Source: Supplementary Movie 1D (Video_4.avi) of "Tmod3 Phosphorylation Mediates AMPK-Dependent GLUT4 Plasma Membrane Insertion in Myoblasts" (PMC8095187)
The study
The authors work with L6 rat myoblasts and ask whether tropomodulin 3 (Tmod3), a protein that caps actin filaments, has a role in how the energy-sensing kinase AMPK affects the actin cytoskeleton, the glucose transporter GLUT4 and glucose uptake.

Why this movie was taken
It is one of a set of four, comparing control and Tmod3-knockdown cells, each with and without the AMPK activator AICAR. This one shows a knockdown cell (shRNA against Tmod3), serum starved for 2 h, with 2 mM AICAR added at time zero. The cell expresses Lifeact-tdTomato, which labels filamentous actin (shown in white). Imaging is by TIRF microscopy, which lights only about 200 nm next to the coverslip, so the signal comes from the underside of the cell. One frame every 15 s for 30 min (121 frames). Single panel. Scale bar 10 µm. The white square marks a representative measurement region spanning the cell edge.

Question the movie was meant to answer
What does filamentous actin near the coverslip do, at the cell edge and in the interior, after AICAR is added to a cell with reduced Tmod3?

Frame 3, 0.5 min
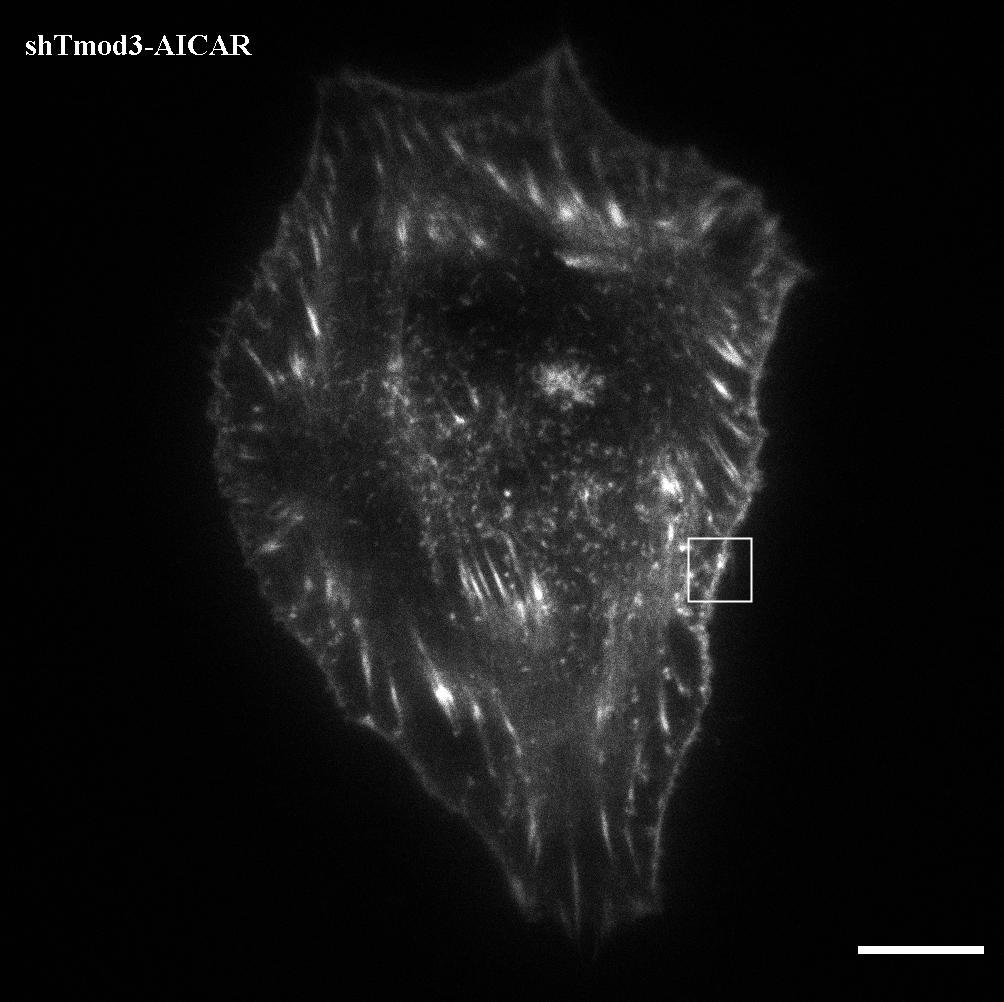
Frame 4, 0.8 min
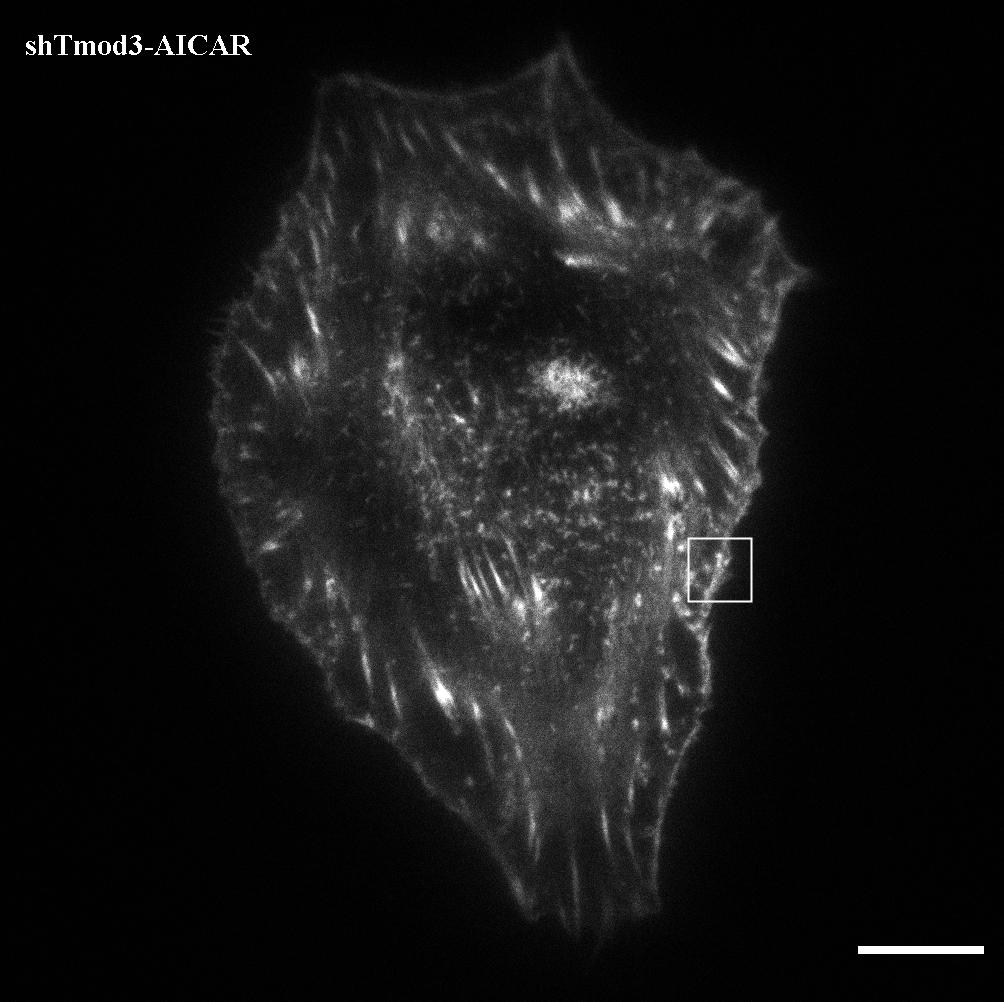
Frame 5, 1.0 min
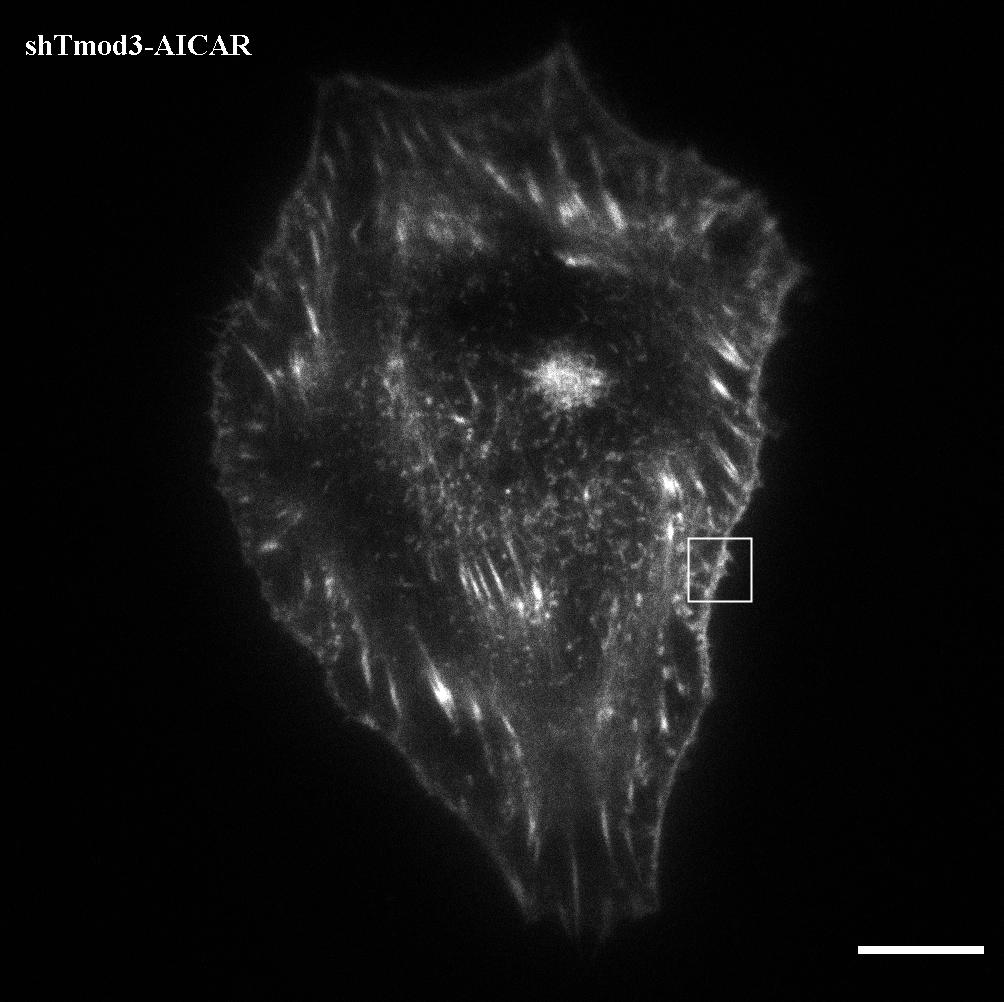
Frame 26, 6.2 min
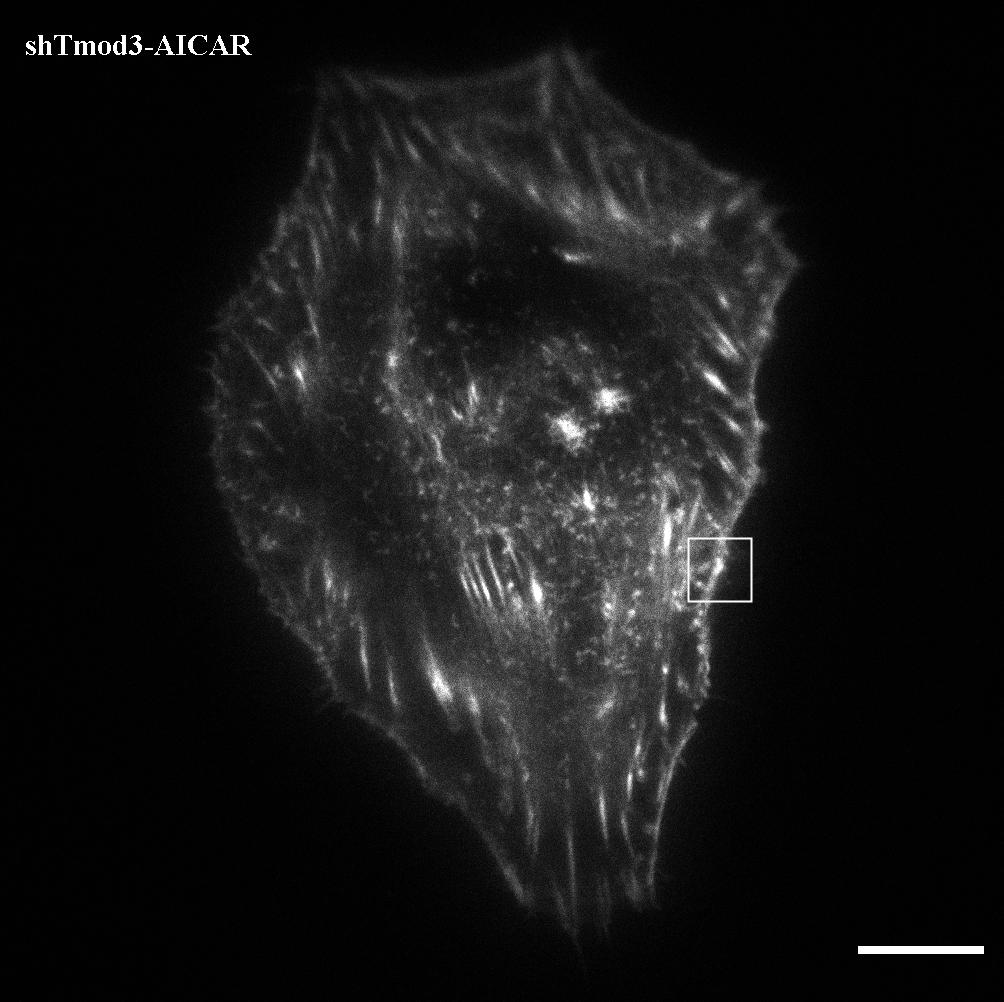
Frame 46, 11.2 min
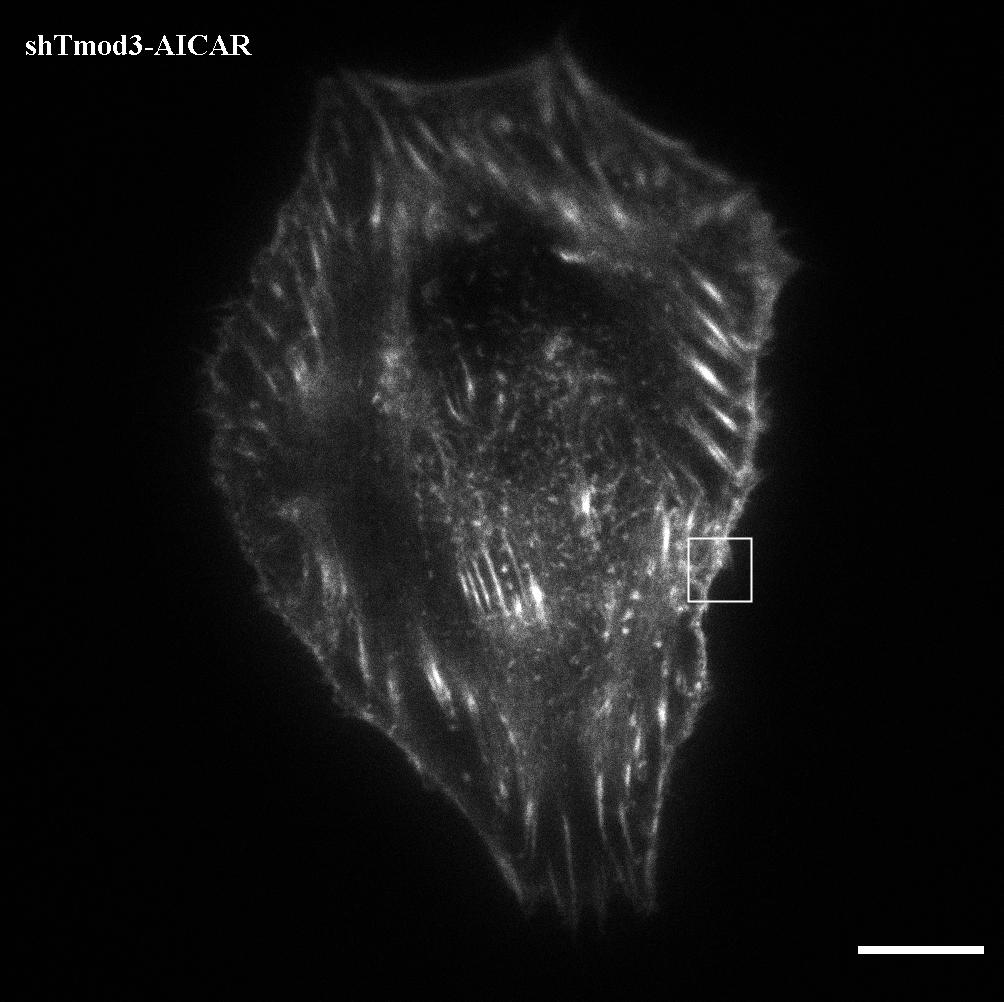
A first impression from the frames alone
The ring fragments keep moving outward as compact foci instead of dissolving where they formed. Seen: measured by eye from the close-ups, the near-flank focus moves from about 3.5 µm from the ring centre at 5 min to about 5 µm at 8.5 min, a drift of roughly 0.4-0.5 µm/min while it shrinks. The narrow-end focus also moves outward before it fades near 7 min. Inference: the front may survive as two localised travelling pulses at about half the ring's earlier speed. Earlier notes treated the foci only as decaying remnants. Slowing with shrinking size would fit a front running out of activator or actin supply, but myosin-driven drift could also move them.

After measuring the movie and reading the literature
Broken actin ring fragments keep travelling outward
After a ring of actin on the underside of one muscle precursor cell breaks up, its two last pieces keep creeping outward at about half a micrometre per minute for 2-4 minutes before fading, as pieces of ordinary ventral actin waves are known to do.

Under this knockdown cell an actin patch opens into a ring, reaches about 3.6 µm radius near 3 min and breaks up. The reader saw the two last pieces keep moving outward. In 2 of 2 pieces, in this one cell, they do. The near-flank piece goes from 3.29 to 4.86 µm from the ring centre between 5.0 and 8.5 min, 0.51 µm/min; the narrow-end piece moves at 0.49 µm/min until too small to follow. The choice of centre hardly matters, and stage drift is about half a pixel against roughly 20 pixels of travel. Four trustworthy patches move at 0.19 µm/min or less, but the patch right beside the flank piece decorrelates too fast to serve as a control.

Mechanism is untested: no myosin inhibition, photobleaching or activator imaging exists. What the pixels allow is a texture test. Edges, peak and newly lit ground advance together, so this is not erosion of a fixed spot. Fine texture in the flank piece hardly follows the envelope in x, whereas a simulated carried piece would. The same test in remnants of two other cells also gave near-still texture over one frame, and removing static structure did not change that. So 3 of 4 objects favour renewal at the front; the narrow-end piece cannot be resolved. Against it, the flank texture does move in y with its envelope, and all intervals widen at longer lags. I keep wave propagation at about 80%.

Two parts of the interpretation need changing. The pieces do not slow as they shrink: the flank piece was almost still at about 3 µm, then went from 0.29 to 0.55-0.57 µm/min and stalled only at the end; the other also sped up. Starvation of the front loses its stated support. 'Half the ring's speed' is true only against the opening phase, 1.0-1.2 µm/min.

Neither knockdown nor AICAR is required. A scrambled cell with AICAR shows a ring that breaks and a surviving arc at about 0.8 µm/min; a WT-rescue cell without AICAR shows a patch moving at 0.7 µm/min. A WT-rescue cell with AICAR shows a brief case. Two of five other movies, including the other knockdown cell, showed none on a coarse look.

The source paper plots mean intensities, flat for shTmod3, and does not mention these waves in what I read. Ventral actin waves are known to travel as moving spots and arcs, and dorsal ruffles to stall and split into arcs that continue. This is a real new case of a known kind, of modest interest.

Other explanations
1. Myosin-driven or cortical-flow drift of pre-made actin (about 12%). FOR: the flank focus texture moves in y with its envelope, and the nearest neighbour patch is unreliable. AGAINST: the main, x, component of motion is not shared by the texture; trusted neighbours move at 0.19 µm/min or less; remnants in 2 of 2 other cells tested show near-still texture at lag 1. In the U2OS paper, earlier work it cites says ventral F-actin waves do not need myosin II, and blebbistatin raised integrin-wave frequency. Not tested here.
2. Apparent motion from uneven decay in place (about 5%). FOR: foci shrink. AGAINST: outer edges and peaks advance; pixels ahead light up late.
3. Stage drift, focus or display artefact (<2%). AGAINST: drift about 0.5 px against about 20 px of motion; no repeated frames in those checked; frame brightness fluctuates about 10% and was normalised.
4. Front running out of activator or actin, shown by slowing with shrinking (rival about cause, not exclusive). The stated sign is wrong for most of the run in 2 of 2 foci. Limited supply as a cause of the final fading is untested.
5. A knockdown- or AICAR-specific effect: travelling remnants occur in a scrambled and a WT-rescue cell, the latter without AICAR, so neither is required. Whether either changes speed or frequency cannot be told from one cell each; the only other knockdown movie opened showed none.

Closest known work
Nearest: PMC3206032 (opened): ventral F-actin waves in U2OS, B16-F10 and fibroblasts under TIRF, as discrete spots, moving spots or semicircular waves; lifetime 1-15 min, area >1.5 µm²; mean speed 1.61±1.06 µm/min in U2OS; integrin speckles in waves stay still. Same: moving ventral actin spots. Differs: cell type, slower here (about 0.5 µm/min, roughly 1 SD below their mean); the passages read do not follow a ring into foci.
PMC4289068 (opened): circular dorsal ruffles slow as they grow, stall, and separate into arc-shaped parts that continue to propagate. Same: stall, breakup, continued travel. Differs: dorsal side, fibroblasts, arcs.
PMC4370635 (opened): ventral actin rosettes expanding as waves and disassembling in minutes. Differs: ARF6/Rac1-driven, breast cancer cells; no travelling fragments in the passages read.
PMC4354152 (opened): Tmod3 in adipocytes; intensity time courses, no travelling foci in the passages read.
PMC5481797 (abstract only): bistable actin fronts in dorsal ruffles.
Left as new: the cell type (L6 myoblast, Tmod3 knockdown) and the measured stall-and-restart of one ventral remnant.

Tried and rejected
Event map over six movies picked up box, text, edge and streak changes; used only as a guide. Wide-band texture partly follows the envelope; lag 3-4 and all narrow-end texture too noisy. Early Video_2 centroids mixed fragment loss, merging and edge protrusion; replaced by a check, where the arc centroid still jumps between frames 53 and 55 and the 70 and 90 degree peaks step back near frame 54. The Video_2 tip texture interval (x 0 to 2, y -1 to 1) does not include its envelope shift (x -1.05, y 2.2) but is broad. Dim mesh patches had weak correlation. Late event at 25-30 min in the main movie: a focus appears and another brightens several µm to its left; viewed, not tracked.

